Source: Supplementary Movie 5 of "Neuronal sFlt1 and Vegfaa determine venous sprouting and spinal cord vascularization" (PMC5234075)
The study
The authors examine how developing spinal cord neurons and the vessels beside them interact in the trunk of living zebrafish embryos, including which endothelial cells make up the intersegmental vessels (ISVs).

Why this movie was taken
It is a cell-origin experiment; artery-derived cells were already known to be present in the dorsal part of venous ISVs, and a contribution from the posterior cardinal vein (PCV) had not been tested. The embryo is Tg(kdrl:nlskikGR); no other mutation or treatment is stated. All endothelial cells express green KikGR (nuclear-targeted). At 30 hpf a small part of the PCV was exposed to UV light, turning its KikGR red; red and green together look yellow. Arrowheads mark PCV-derived cells the authors follow. Single panel, confocal time-lapse, 18 frames; printed clock from 30.0 to 69.2 hpf (the paper's text says 30–60 hpf). The frame interval is not stated. The caption gives the scale bar as 20 µm.

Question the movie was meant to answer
Where are the photoconverted PCV cells and their descendants found over time, and do they stay in place or move?

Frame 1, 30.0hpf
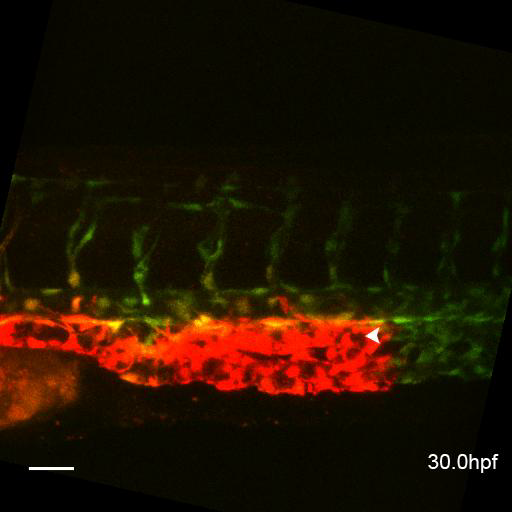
The trunk's first vascular network is in place, and the vein beneath it is now marked so that its cells can be traced. In zebrafish, primary sprouts from the dorsal aorta build the ISVs and join dorsally into the dorsal longitudinal anastomotic vessel (DLAV). From about 32 hpf, secondary sprouts leave the PCV, driven by Vegfc–Flt4 signalling; some connect to ISVs and make them venous, while others supply lymphatic precursors. How far PCV cells travel into a venous ISV, whose dorsal part is known to contain artery-derived cells, is the open question.

Here the ISVs span the trunk, and T-shaped branches at several tips show the DLAV assembling. Photoconverted KikGR fills the ventral vein across several segments and ends sharply at its tailward side, where the first tracked cell is marked. The aorta and ISVs carry mostly unconverted protein. A few strongly converted projections already reach dorsally across the aorta toward ISV bases, probably early secondary sprouts.

Conversion is permanent for existing protein, but continued synthesis adds unconverted KikGR and division dilutes the label, so descendants should become mixed. Some ISV bases already look weakly mixed, perhaps from stray conversion, so strong converted signal arriving later will be the safer evidence of venous origin.

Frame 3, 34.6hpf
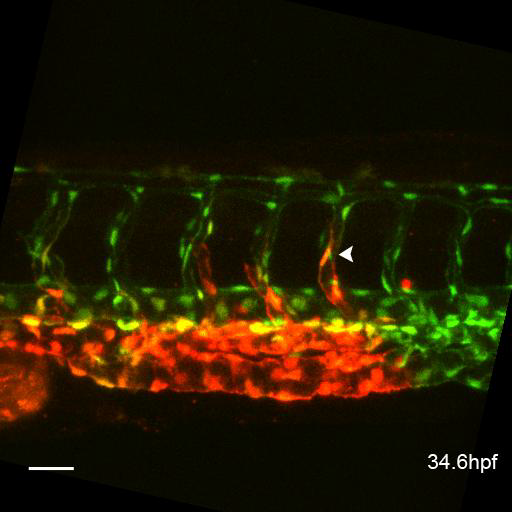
PCV cells have left the vein as secondary sprouts, and the tracked cell has climbed onto an ISV. By 32.3 hpf several strongly converted sprouts cross the aorta, and the tracked cell reaches its ISV base. By 34.6 hpf its body lies partway up the trunk with a process stretching further dorsally, while a second converted cell follows below, so the sprout probably advances as a short chain.

Neighbouring sprouts differ: one nearer the head runs beside its ISV and still looks separate, and another sends a branch off to the side. Either could join later or supply lymphatic precursors. The tracked sprout overlaps unconverted ISV cells, but a shared lumen or flow is not visible.

Upper ISVs and the now continuous DLAV remain mostly unconverted, fitting their aortic origin. Along the PCV–aorta border, many cells look mixed, probably from newly made KikGR, partial conversion or overlap in depth.

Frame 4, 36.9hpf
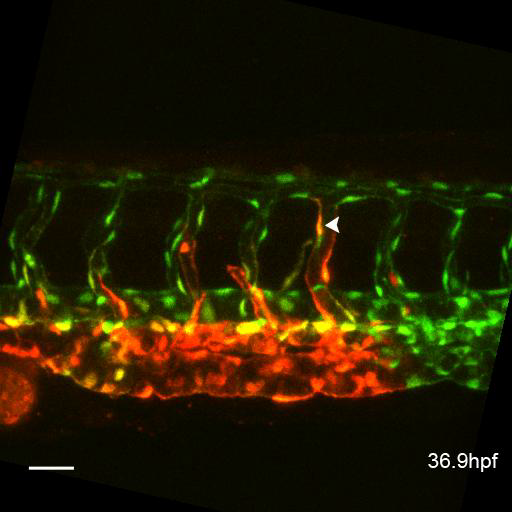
The tracked PCV-derived cell is still migrating dorsally along the ISV. Its body has gone from about a third to nearly two-thirds of the way up the trunk, and its leading process now meets an unconverted cell where the ISV joins the DLAV. A follower has climbed onto the opposite side of the vessel, and converted cells now extend back to the PCV. With converted walls on both sides of a dark centre, the lower ISV is probably opening as a venous tube, though flow is not visible. Strong converted signal this high favours migration of PCV cells over stray conversion of ISV cells.

Other sprouts are at different stages. The one that looked separate now overlaps its ISV, with a rounded cell at mid-trunk that may be preparing to divide. Nearer the head, another converted sprout reaches an ISV base. The side-branching sprout has advanced little, so its fate remains open.

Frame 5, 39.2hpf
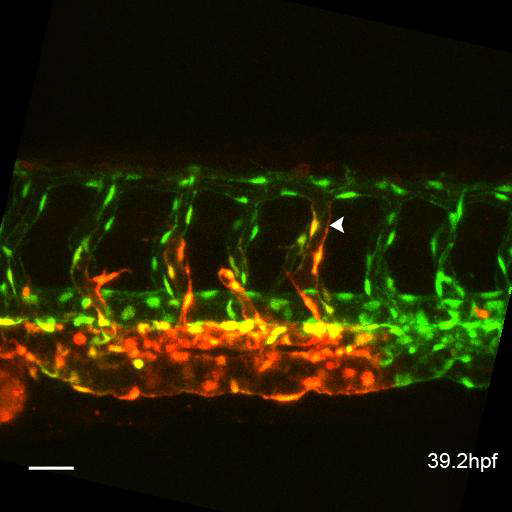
The leading PCV-derived cell has paused near the top of its ISV while the cells behind it catch up. The tracked cell body stays at the same height just below the DLAV, and its follower climbs slightly on the opposite wall, sending a process almost to the DLAV. The tracked cell now looks more mixed, as do several sprout nuclei, which fits newly made KikGR adding to old converted protein. Nearer the PCV, a converted cell points headward, away from this wall, so the continuous venous tube suggested earlier is less certain.

On the ISV that held the rounded cell, two elongated converted cells now lie at mid-trunk. Division is possible, but their label ratios differ and no split was seen. A third, lower cell now links them to the PCV.

The side-branching sprout has become thicker and blunt-tipped without climbing its ISV, and the next sprout headward has put out a lateral process. Both could be lymphatic precursors, but neither fate is settled.

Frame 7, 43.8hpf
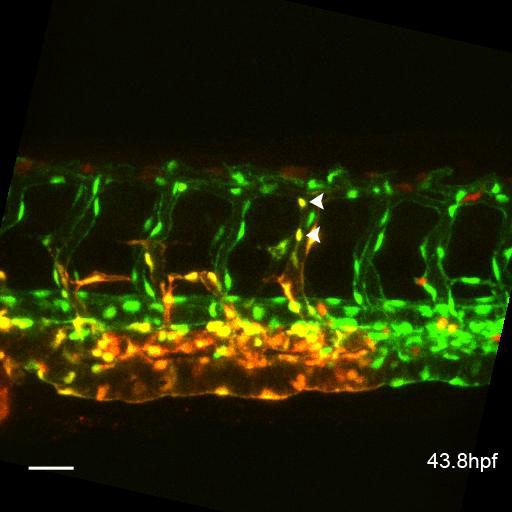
The tracked PCV-derived cell has probably divided inside the ISV, leaving venous descendants near the vessel's top. At 41.5 hpf it is still one elongated cell on the headward wall; by 43.8 hpf two compact, similarly mixed nuclei lie there along the vessel axis, one just below the DLAV. Mitosis was not caught, but the converted follower remains on the opposite wall, and a rounded body lower on the headward wall at 41.5 hpf carried almost only converted protein, so neither matches the second nucleus. An unconverted nucleus persists between these cells, so this ISV is a mosaic. A weakly mixed cell just headward of the vessel, turned lengthwise at 41.5 hpf, has become stellate and may be another PCV derivative, from this or the opposite body side.

Other PCV-derived cells are turning lengthwise along the trunk. The blunt-tipped sprout extends headward until it meets its neighbour, while the headmost one stretches between ISVs, both at the level where the ISVs bend. In zebrafish this is the horizontal myoseptum, where lymphatic precursors gather, though no lymphatic marker is present. The link from PCV to the mid-trunk cells noted at 39.2 hpf was transient: the lower cell separates from them and joins this bridge instead. Most secondary sprouts at future arteries connect and then disconnect in this way (PMC6737902).

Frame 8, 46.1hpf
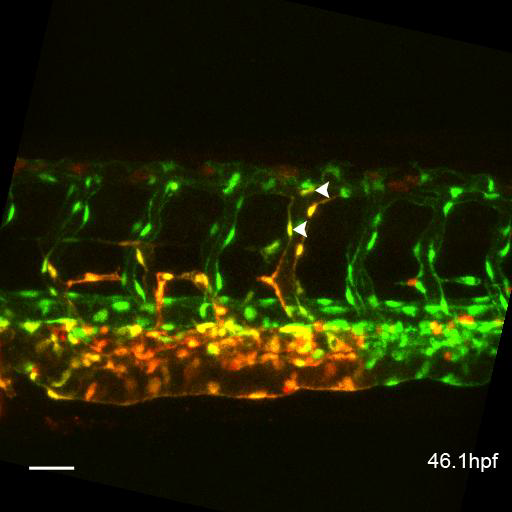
PCV-derived cells now reach the DLAV and make up much of this ISV. The upper marked cell has left the ISV's top and lies flattened beside an unconverted nucleus in the DLAV, so venous descendants can move beyond the vein they help form. The lower one has kept its place relative to the trunk, now slender along the headward wall with a process reaching the DLAV. On the tailward wall, two converted nuclei replace the single follower, which suggests another division, though a cell climbing from below remains possible; the converted signal is saturated in both, so their label cannot test whether they are sisters.

The sprout's Y-shaped base now joins that headward wall while keeping a headward tip. With the walls farther apart above, this revives the case for an opening venous tube, though flow is still not visible.

The lengthwise bridge has thinned in its middle but stays at the level where the ISVs bend. In the unconverted segments nearer the tail, endothelial cells also stretch lengthwise at this level, so the pattern is a general one and fits lymphatic precursors at the horizontal myoseptum. A second, fainter row lies more dorsally at mid-trunk, where a fine process has lengthened headward; it may follow another path or belong to the opposite body side.

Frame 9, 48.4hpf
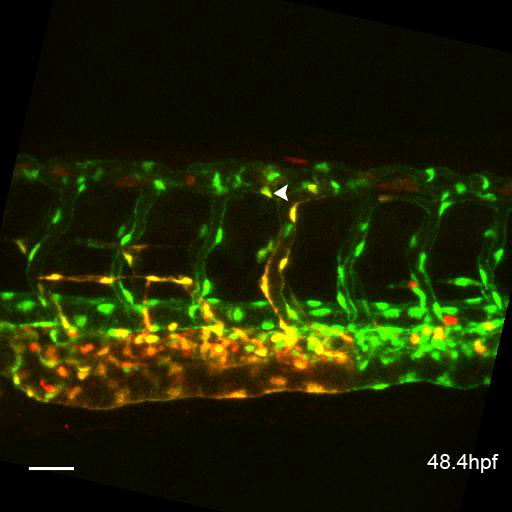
The last tracked PCV-derived cell has probably left the ISV, so two venous descendants now occupy the DLAV. The headward wall is empty where the lower marked nucleus lay, and a mixed nucleus sits beyond its upper corner, where that cell's process had pointed; the other is slightly tailward. The cells could have exchanged identities between frames, but both now lie in the DLAV. PCV cells are therefore passing through the vein while others replace them.

The Y-shaped sprout supplies that replacement: it has lost its headward tip and become a smooth, strongly converted wall running from the PCV to the upper ISV. With the two tailward-wall nuclei still in place across a dark centre, this strengthens the case for an open venous tube, although flow remains unseen.

Nearer the head, converted cells now form a continuous lengthwise chain across an ISV, closing the earlier gap, while one PCV stalk thins. This resembles lymphatic precursors linking up and detaching, but their identity remains untested.

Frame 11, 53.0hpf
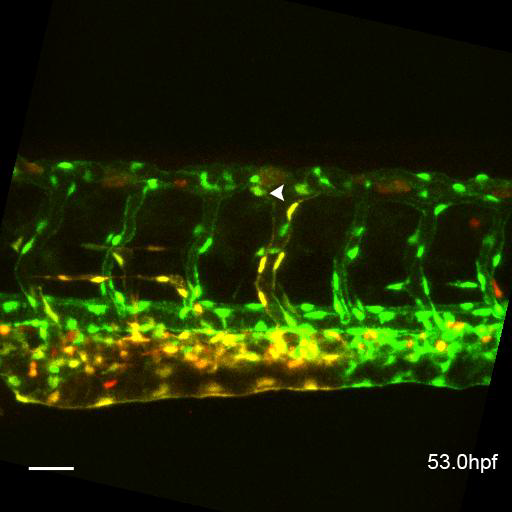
PCV-derived cells that reached the DLAV have largely stayed there, while the ISV below adds venous wall cells, probably by division. Both mixed nuclei in the DLAV keep nearly the same places relative to the ISV top, though their ratio of converted to unconverted signal has fallen from about 0.8 at 48.4 hpf to about 0.5 as new protein accumulates; neighbouring DLAV nuclei stay at 0.2–0.3. On the headward wall, the single converted nucleus swells at 50.7 hpf; by 53.0 hpf two slender nuclei of equal size lie one above the other, together slightly larger than the swollen one. This fits a division better than a cell climbing from the PCV, but mitosis itself was not caught, and both signals are saturated, so their mixture cannot confirm kinship. The two tailward-wall cells hold position, so the rapid dorsal movement has slowed.

Nearer the head, the lengthwise chain is separating from the vein: one PCV stalk fades to a few fibres, and the tailward stalk breaks down as the chain's last cell turns ventrally along an unconverted ISV. Its middle has thinned again. In zebrafish, most migrating lymphatic precursors associate with arterial ISVs (PMC9042226), which this resembles, but identity remains unproven.

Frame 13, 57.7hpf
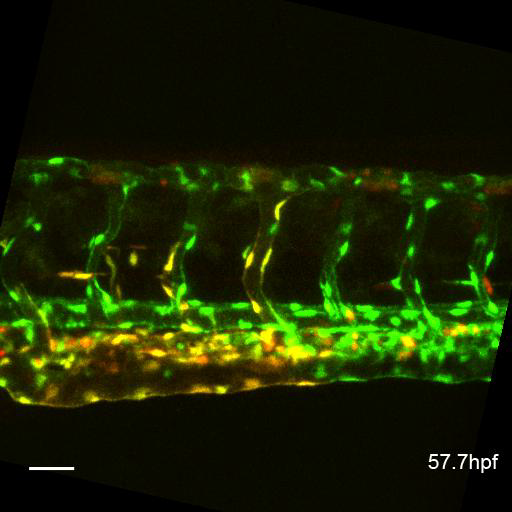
The converted ISV has become a fairly stable mosaic, while the lengthwise chain nearer the head breaks up and its cells turn onto neighbouring vessels. Mixed nuclei persist in the DLAV near the ISV's top; their share of converted KikGR no longer falls clearly and still exceeds that of other DLAV nuclei, so PCV-derived cells are staying there. The tailward-wall cells hold their levels around an unconverted nucleus. On the headward wall, the lower of the two presumed daughters settles ventrally to aortic level while the upper keeps its place. This probably spreads wall cells along the tube, whose dark centre persists; flow is still not visible. The weakly mixed cell that lay headward of this ISV now hugs its wall beside the upper daughter, perhaps from outside.

In the chain, the middle gap widens by 55.3 hpf. By 57.7 hpf its tailward cells line the headward side of an unconverted ISV, one now reaching dorsally and the other remaining below; the 53.0 hpf ventral turn was therefore only part of the rearrangement. The remaining PCV stalk fibres have also gone. Lymphatic precursors spread along arterial ISVs in this way, probably following Cxcl12 and other vessel cues, but neither marker nor cue is shown here.

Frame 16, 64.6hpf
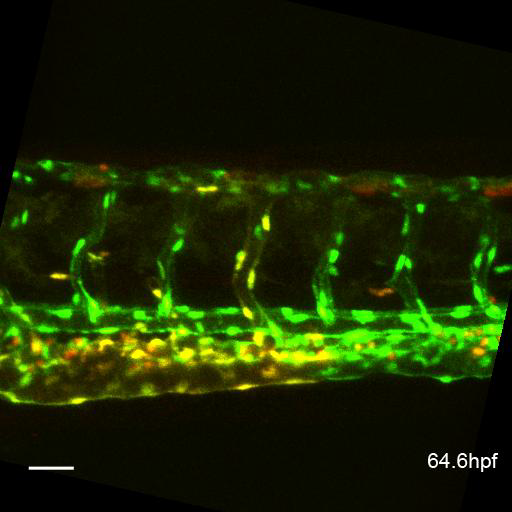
A PCV-derived cell from the broken chain has climbed an unconverted ISV to DLAV level, while the converted ISV stays a mosaic. At 60.0 hpf this strongly converted cell has crossed from the headward side to overlap an unconverted nucleus in the upper ISV. By 62.3 hpf a compact cell with similar label lies just tailward of the ISV top, about a third of the aorta–DLAV distance higher, and by 64.6 hpf it is stretched lengthwise there. Lymphatic precursors climb arterial ISVs in this way to build dorsal lymphatics, so it probably crawls outside the artery, though joining the DLAV itself is not excluded. PCV cells can thus reach this level without passing through a vein. Its partner stays low and becomes compact, perhaps beginning ventral lymphatic growth.

Cells at mid-trunk nearer the head keep changing shape and position, as if searching for a path, while their ventral strand disappears.

In the converted ISV, wall cells remain in the same order, but both converted cells on the tailward wall shift ventrally by about one nucleus length, while those on the headward wall hold their levels. Nuclei in the neighbouring unconverted ISVs shift much less, so trunk growth does not explain this; the vessel's wall cells can still slide. Its DLAV descendants are now hard to distinguish as converted label fades.

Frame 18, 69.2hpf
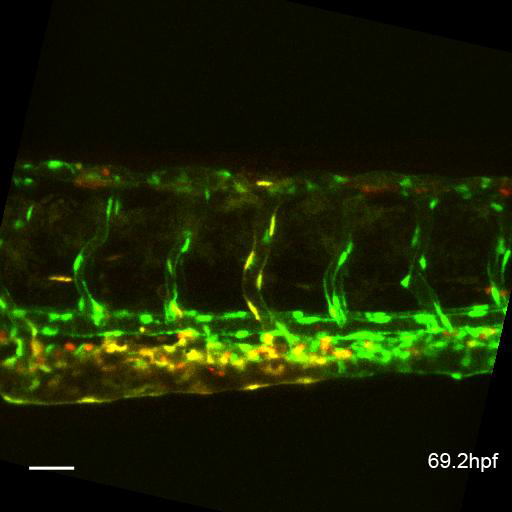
The converted ISV has settled, while at least one PCV-derived cell outside it keeps migrating. Its four converted nuclei stay in order around the unconverted one and now keep nearly the same levels. Plump at several places at 64.6 hpf, they are slender again, much as most were at 60.0 hpf, so this is probably a passing shape change rather than a step in tube maturation. The long dark centre persists; flow is still not visible.

The strongly converted cell that climbed the unconverted ISV now travels lengthwise at DLAV level, moving little until 66.9 hpf, then shifting tailward by more than half a segment to reach the top of the converted ISV by 69.2 hpf. This is close to the pace at which it climbed, so the same cell could have made both moves. Such movement fits a lymphatic precursor crawling along the DLAV better than a wall cell, though identity was not tested and the two could have been confused between frames. Its lower partner leaves its place beside the ISV. A converted nucleus at aortic level may be that cell, but another already lay in this ISV's base, so a ventral move is not established. Headward, one mid-trunk cell stays put while the other fades from view.

PCV descendants thus populate a venous ISV up to its top, some entering the DLAV early, and move most before the vessel settles.

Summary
The trunk venous system is built by remodelling: PCV cells invade ISVs first made by the aorta. At 30.0 hpf converted KikGR marks the PCV, while ISVs are mainly unconverted. Sprouts cross the aorta by 32.3 hpf, probably driven by Vegfc–Flt4, as known from other work. The tracked cell is partway up an ISV at 34.6 hpf and just below the DLAV by 36.9–39.2 hpf, with followers behind. Nuclear number rises by 43.8 hpf, probably through division, and by 46.1–48.4 hpf two descendants appear to lie in the DLAV. A sprout from the PCV then lines the lower wall, and converted walls flank a dark centre, suggesting an open tube, although flow was not seen. From about 53 hpf wall cells keep their order; one settles ventrally by 57.7 hpf, and the tailward-wall cells slide ventrally by about a nucleus length by 64.6 hpf. Other PCV cells form a lengthwise chain where the ISVs bend, the level of the horizontal myoseptum, which breaks up by 57.7 hpf; some resemble lymphatic precursors. Continued KikGR synthesis makes descendants increasingly mixed.

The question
PCV-derived cells do not simply stay at the ISV base. They migrate to its top, and some appear to enter the DLAV, while others remain as wall cells beside unconverted cells. The movie answers clearly that PCV cells contribute to the dorsal part of this venous ISV: compare 30.0 with 36.9–39.2 hpf, then 46.1 and 57.7 hpf. It answers only partly how long they stay. Wall cells persist to 69.2 hpf, but the DLAV descendants become hard to identify after about 60 hpf as converted label fades. An unconverted cell in the upper ISV is probably artery-derived, but at the base one wall of mostly unconverted protein runs down to the PCV near its unconverted part, so lack of conversion alone does not prove arterial origin. Divisions and individual identities are inferred between frames, and essentially one ISV in one embryo is followed.

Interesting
First, an unconverted nucleus persists among converted cells in the upper ISV through 69.2 hpf. In other work, PCV cells displace arterial cells from venous ISVs into the DLAV without a change of identity (PMC6294260). Replacement may simply be incomplete here, or this cell may be retained and become venous; the mosaic is fairly certain, any identity change a guess. Arterial and venous reporters with longer single-cell tracking would test it.

Second, rapid dorsal migration ends once the tube appears open, and the tailward-wall cells later slip back. Venous ISV flow runs ventrally, and in other embryos endothelial cells migrate against it; reduced flow leaves the dorsal part arterial (PMC6294260). Yet cells in future venous ISVs already polarise dorsally before sprouts connect (PMC6737902), so early migration here need not depend on flow. The slowing is moderately certain, its cause unknown. Flow imaging, with tnnt2a knockdown to stop the heartbeat, would separate these.

Third, similar-looking sprouts diverge: one lines an ISV, while others form a transient chain, and one cell later climbs an unconverted ISV. Contact alone probably does not select the fate: most sprouts also connect to future arteries, then disconnect and supply lymphatic precursors, and ISV fate appears biased beforehand (PMC6737902). The divergence is clear; lymphatic identity is only probable. Prox1 or lyve1b reporters would test that identity, and a Notch reporter would test whether the contacted ISVs differed from the start.

